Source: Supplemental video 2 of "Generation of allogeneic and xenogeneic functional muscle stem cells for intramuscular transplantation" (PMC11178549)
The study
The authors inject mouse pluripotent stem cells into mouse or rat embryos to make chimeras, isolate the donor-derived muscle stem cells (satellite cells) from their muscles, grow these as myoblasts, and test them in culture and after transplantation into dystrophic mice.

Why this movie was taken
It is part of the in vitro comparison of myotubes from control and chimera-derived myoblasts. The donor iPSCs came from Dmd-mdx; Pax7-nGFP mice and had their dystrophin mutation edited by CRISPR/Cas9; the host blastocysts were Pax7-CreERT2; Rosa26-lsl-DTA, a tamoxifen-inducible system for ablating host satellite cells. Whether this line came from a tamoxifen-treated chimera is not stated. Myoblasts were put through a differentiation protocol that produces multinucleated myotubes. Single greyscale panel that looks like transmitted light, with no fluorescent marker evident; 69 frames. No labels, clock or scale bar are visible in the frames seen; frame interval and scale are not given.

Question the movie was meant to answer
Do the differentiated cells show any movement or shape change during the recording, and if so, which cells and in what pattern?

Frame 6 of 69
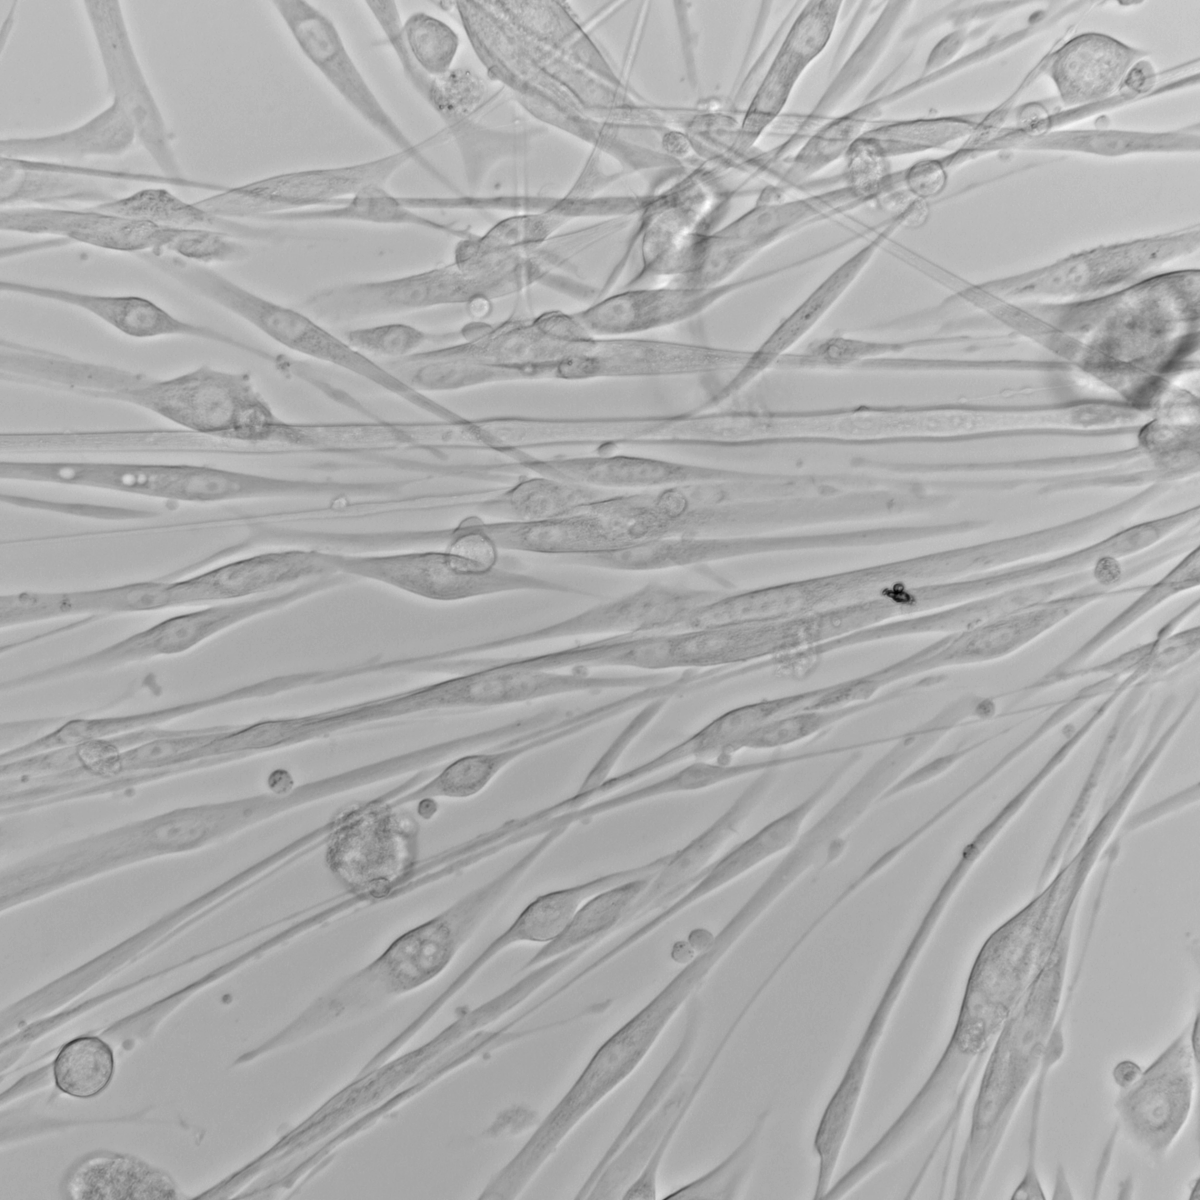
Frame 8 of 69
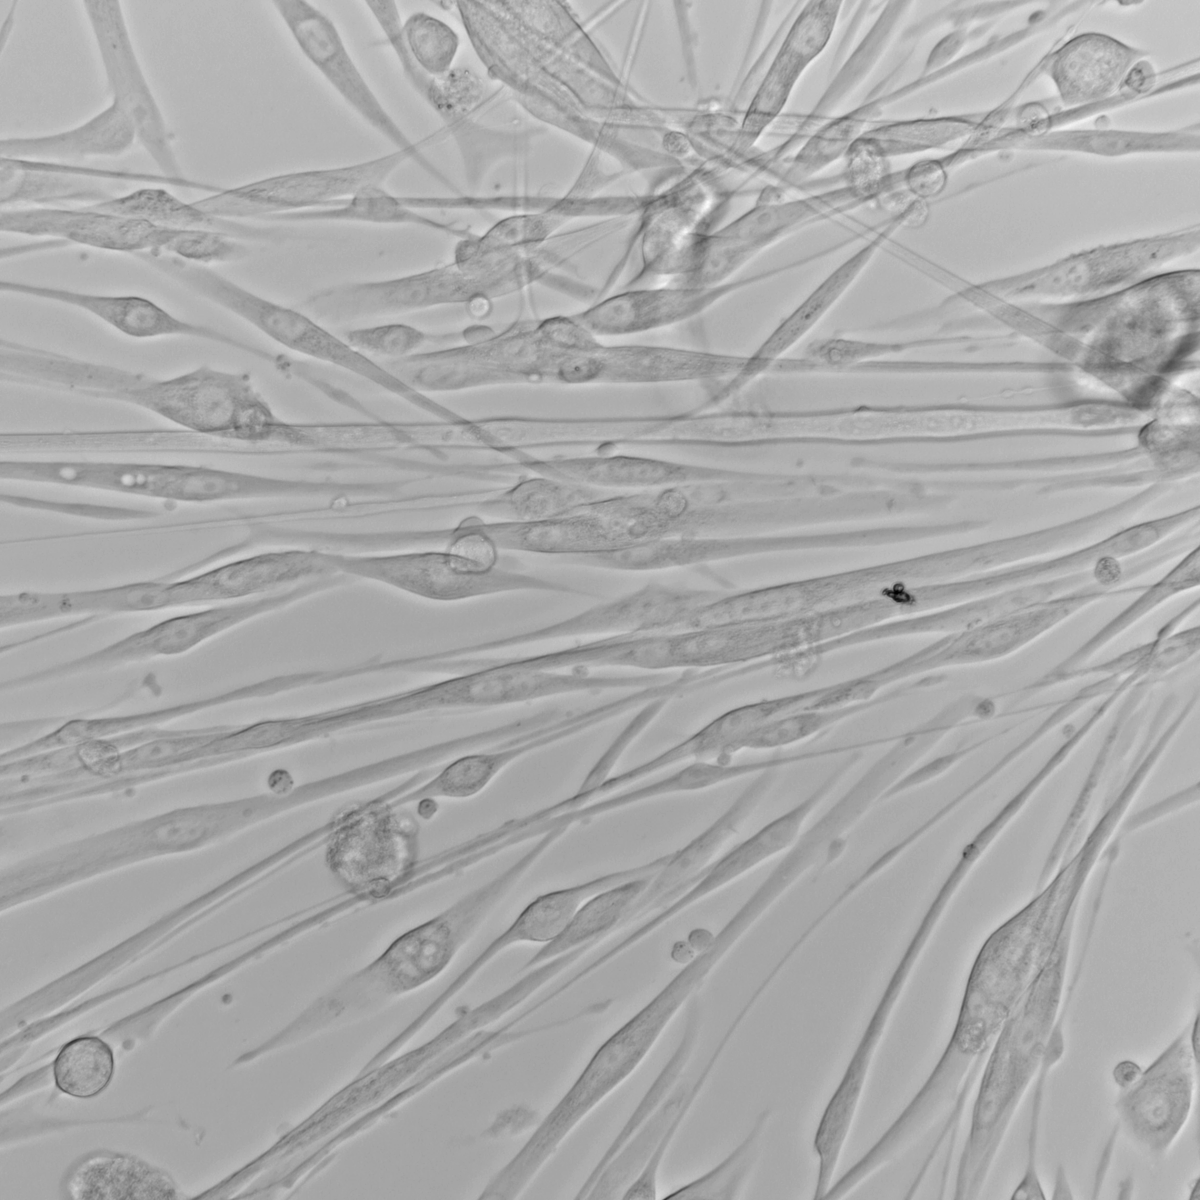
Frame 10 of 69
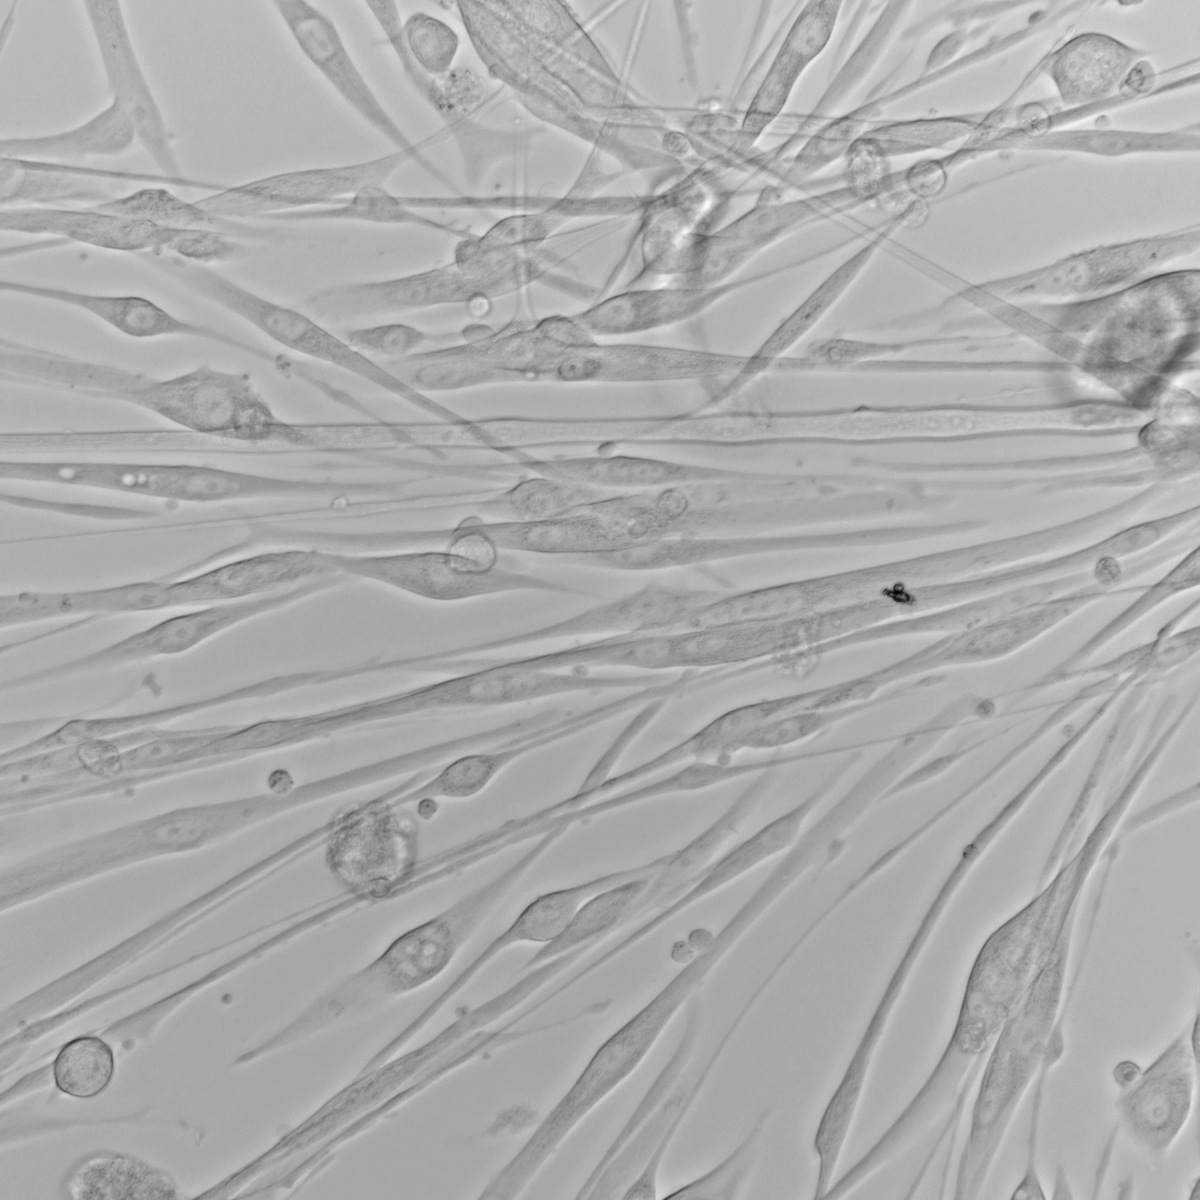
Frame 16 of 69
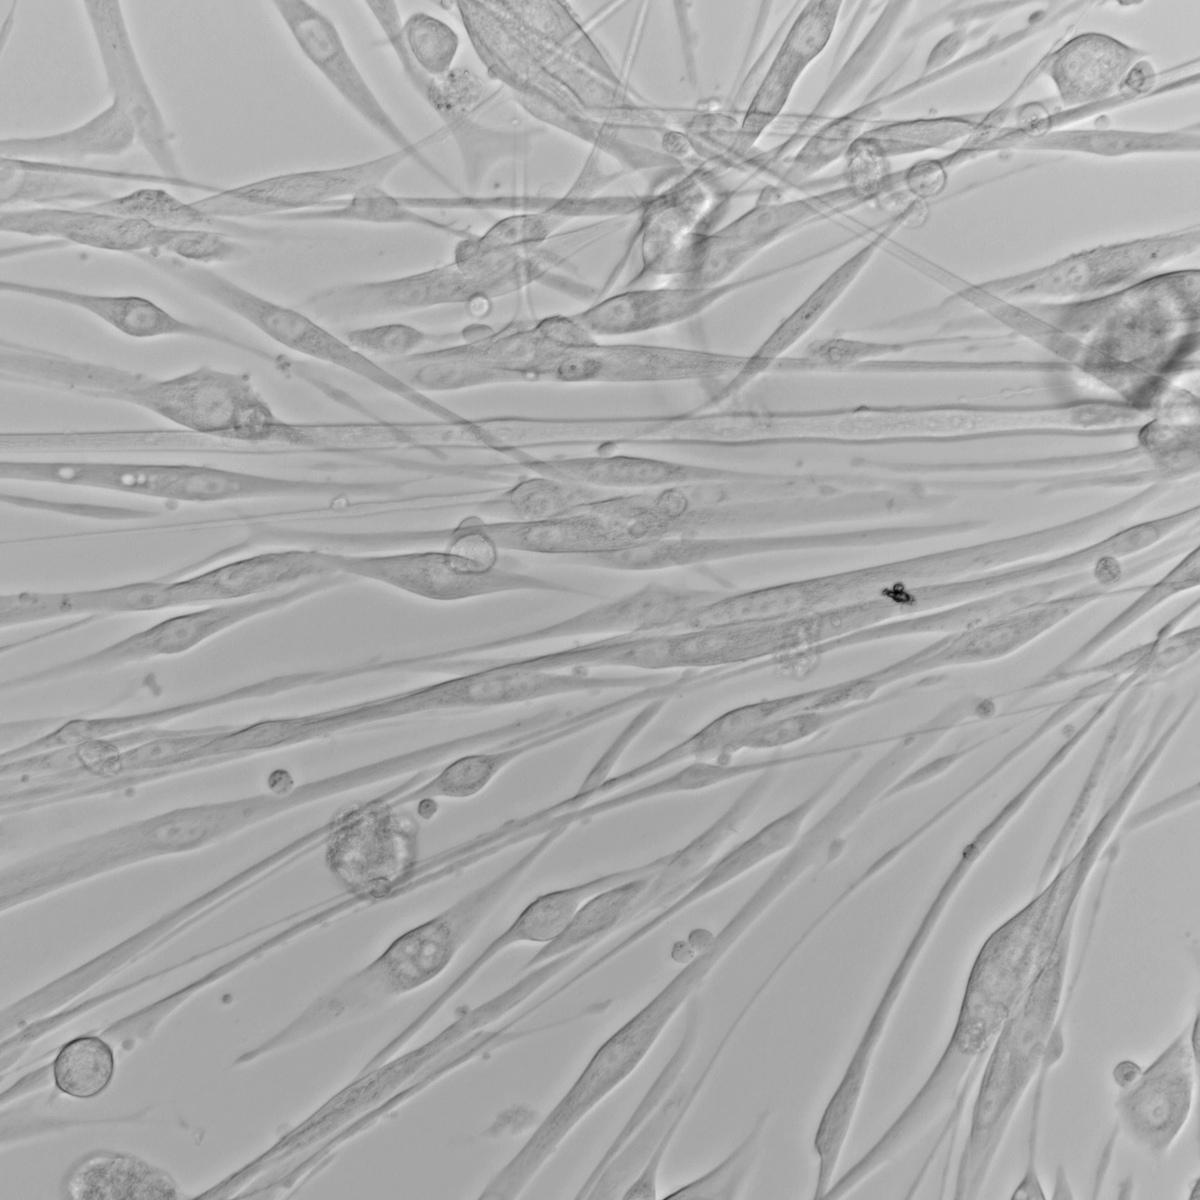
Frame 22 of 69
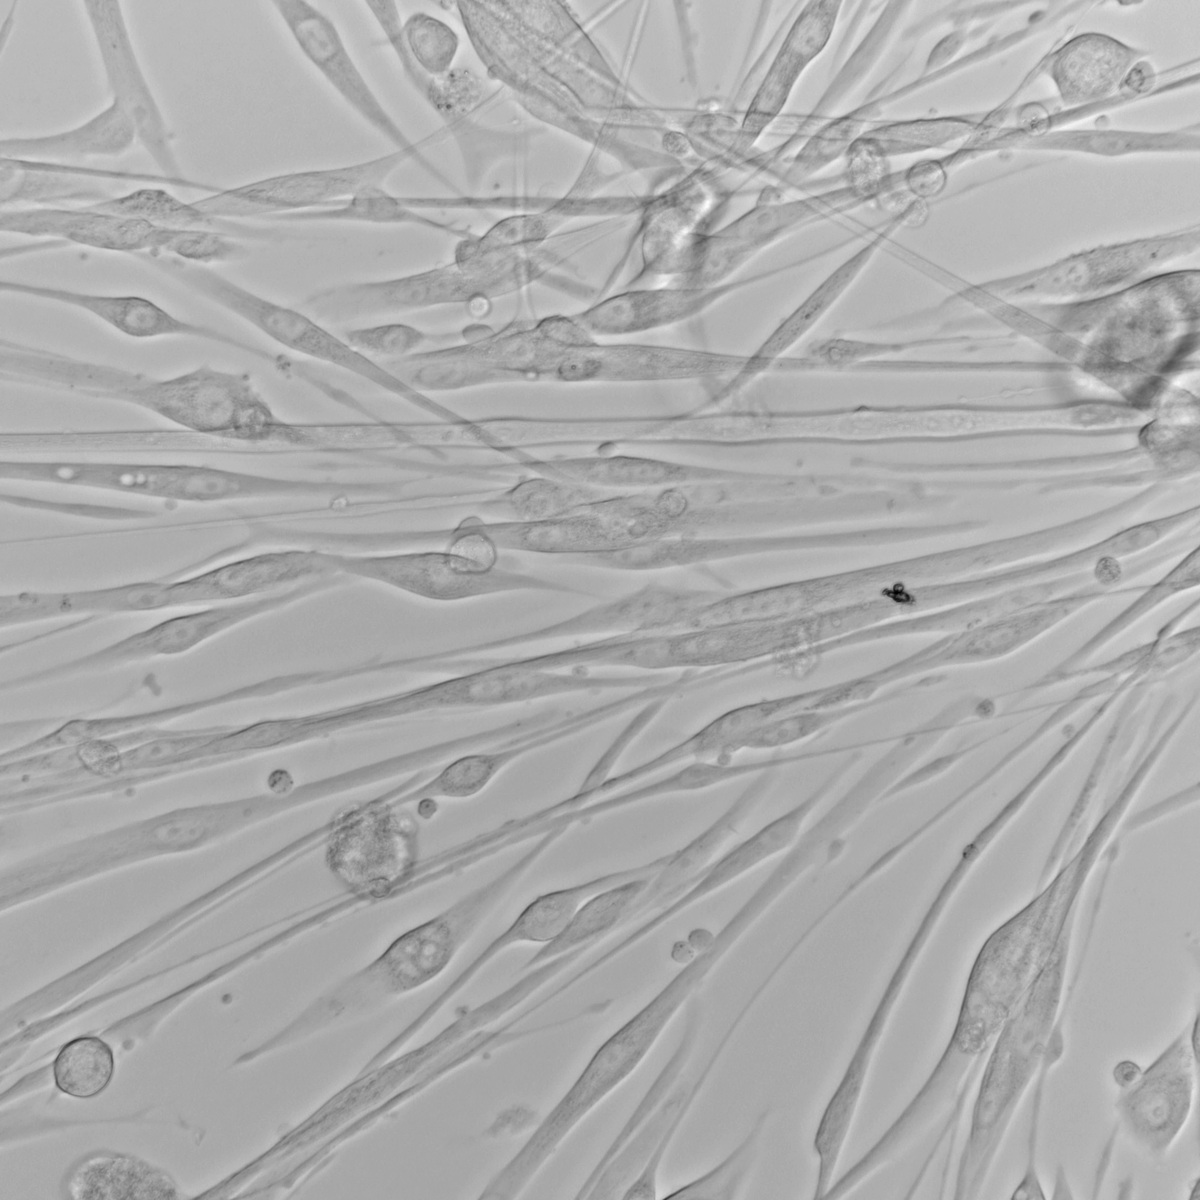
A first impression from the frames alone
Two distant fibres treated as independent keep nearly the same beat, one leading by zero to one frame. The notes log speckled-myotube contractions near 3, 7, 11, 14, 17, 20, 23, 27, 29, 32-33 and 35-36. They log axial slides near 4, 8, 11, 15, 18, 21, 24-25, 27-28, 30, 33 and 36. Each axial slide follows or coincides with a speckled contraction, usually within one frame, for about eleven beats. The notes never compared these series and called the cells unsynchronised. Hidden electrical coupling, a long mechanical link that paces by stretch, or a shared diffusible or ionic cue could produce this. Two free oscillators with nearly the same period of just over three frames could also look locked for this long. The speckled cell reportedly kept beating around 44-45 when the axial partner missed, which favours free oscillators or weak coupling. The times come from frame-by-frame notes; the contact sheets omit too many frames to confirm every beat.

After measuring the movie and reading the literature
Two muscle fibres' matched beats drift apart
Two cultured muscle fibres far apart in one dish beat one-for-one for 13 beats in a row and then slipped freely past each other for the last 7, which fits two independent cells with briefly similar rates better than a lasting link, although a brief weak link is not excluded.

What cannot be shown comes first: no cell was silenced and the recording is 69 coarse frames of unknown interval, so any cause is inferred. The evidence is one pair in one movie.

Nerve-free cultured myotubes twitch on their own. Here a speckled myotube at lower left and a vacuole-bearing fibre about 600 pixels away seemed to beat together. The reader's times hold. The speckled cell's motion component has its extremes at the logged frames, and the fibre slides about 3 pixels at nearly all of its logged frames, against 0.43 pixel or less in a still area.

A beat lasts about three frames, so matching to within one frame is easy: independent surrogates do it on about two thirds of beats. Fitting a twitch shape recovers finer timing. To frame 43, 13 of 13 fibre beats follow one speckled beat each, by 0.71 +/- 0.29 frames (vector strength 0.85). Over the last 7 beats the vector strength is 0.10 and the speckled cell gains about 1.6 cycles. The reader named such drift as the refutation.

The early match is borderline. With rates matched or slow trends kept, equally long runs occur in 7-10% of surrogates, from a pair and window picked afterwards. Same-beat interval changes are weakly correlated (r 0.17, p 0.29), and over the movie neither cell's interval depends on the other's firing. No moving link was found in the sampled corridor.

Several measurements go the other way. Circular shift gives p below 1/60. Whole-movie surrogates give p 0.001-0.010 for the early match, matched rates over frames 0-43 give p 0.019, and whole-movie vector strength gives p about 0.046. The lag is self-restoring (p 0.035) and narrow (p 0.040), and both cells' next intervals vary with lag in the correcting direction. Both also had a long interval near frames 41-46. A brief weak link is therefore not excluded.

A useful comparison is the central myotube, whose axial slide follows the fibre at -0.1 frame, with correlation 0.90 early and 0.96 late. My measure thus detects a lasting link through the period of slip. It moves in the opposite direction to the fibre; what joins them is untested.

In other movies, video 5 has beaters with different periods, and videos 1, 3 and 4 have areas sharing a rhythm, at correlation level only. The paper says the myotubes contract spontaneously; Supplemental Figure 8 shows staining. Independent and joined myotubes are both described in PMC5095645. Free oscillators are my best reading (about 80%).

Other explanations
1. Weak or transient coupling (electrical through partly fused processes, or stretch) lost near frame 43: about 14%. For: the p 0.019-0.047 results and lag correction above. Against: later slip over 7 beats, no shared same-beat fluctuations, no moving link in the sampled corridor. A non-moving or off-field link cannot be excluded.
2. Shared slow cue (temperature, light, ions): about 5%. For: both have a long interval around frames 41-46 and both shorten somewhat from frame 4 to 40. Against: afterwards one speeds up and the other returns to 3.1-3.7 frames; other cells keep 3.9- and 6.5-frame rhythms.
3. Imaging artefact: about 1% for the beats. Still area within 0.43 px, no repeated frames. Coarse sampling does inflate the whole-frame match; frame interval is unknown, so aliasing is not fully tested.

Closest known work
Nearest: PMC5095645 (opened). Rat myotube cultures on electrode arrays show concomitant bursts, attributed to electrically interconnected, incompletely fused myotubes; it also cites work finding myotubes electrically independent. Same: aneural cultures, spontaneous activity, both shared and independent rhythms. Differs: electrical recording; our pair is tracked by movement and slips.
PMC6190753 (opened): mouse primary myotubes spike somewhat randomly early and synchronise across the culture by about 31 days, 9 of 9 cultures. Differs: electrical spikes, much older cultures than the 5-7 days here.
PMC7712960 (opened): iPSC-derived human myotubes monitored by pixel intensity; passages read concern stimulated synchrony.
Other hits were seen only as abstracts.
Left as new: only the timing of this one pair, 13 matched beats then slip; no new mechanism.

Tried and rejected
First displacement estimate for the speckled cell mixed motion components and gave wrong peaks; replaced by the first pixel component and twitch fit. First twitch fit of that cell (R2 0.92) missed the beat near frame 62; reseeded (R2 0.98). A first surrogate script returned no output and is not used. Circular-shift correlation favoured a link (p <1/60) but with about 60 shifts of near-periodic signals it flags several other pairs too, so interval surrogates were preferred; its result is still reported as against my reading. Repeated frames and drift checked. Not done for lack of calls: beat-level timing of all pairs in all movies.

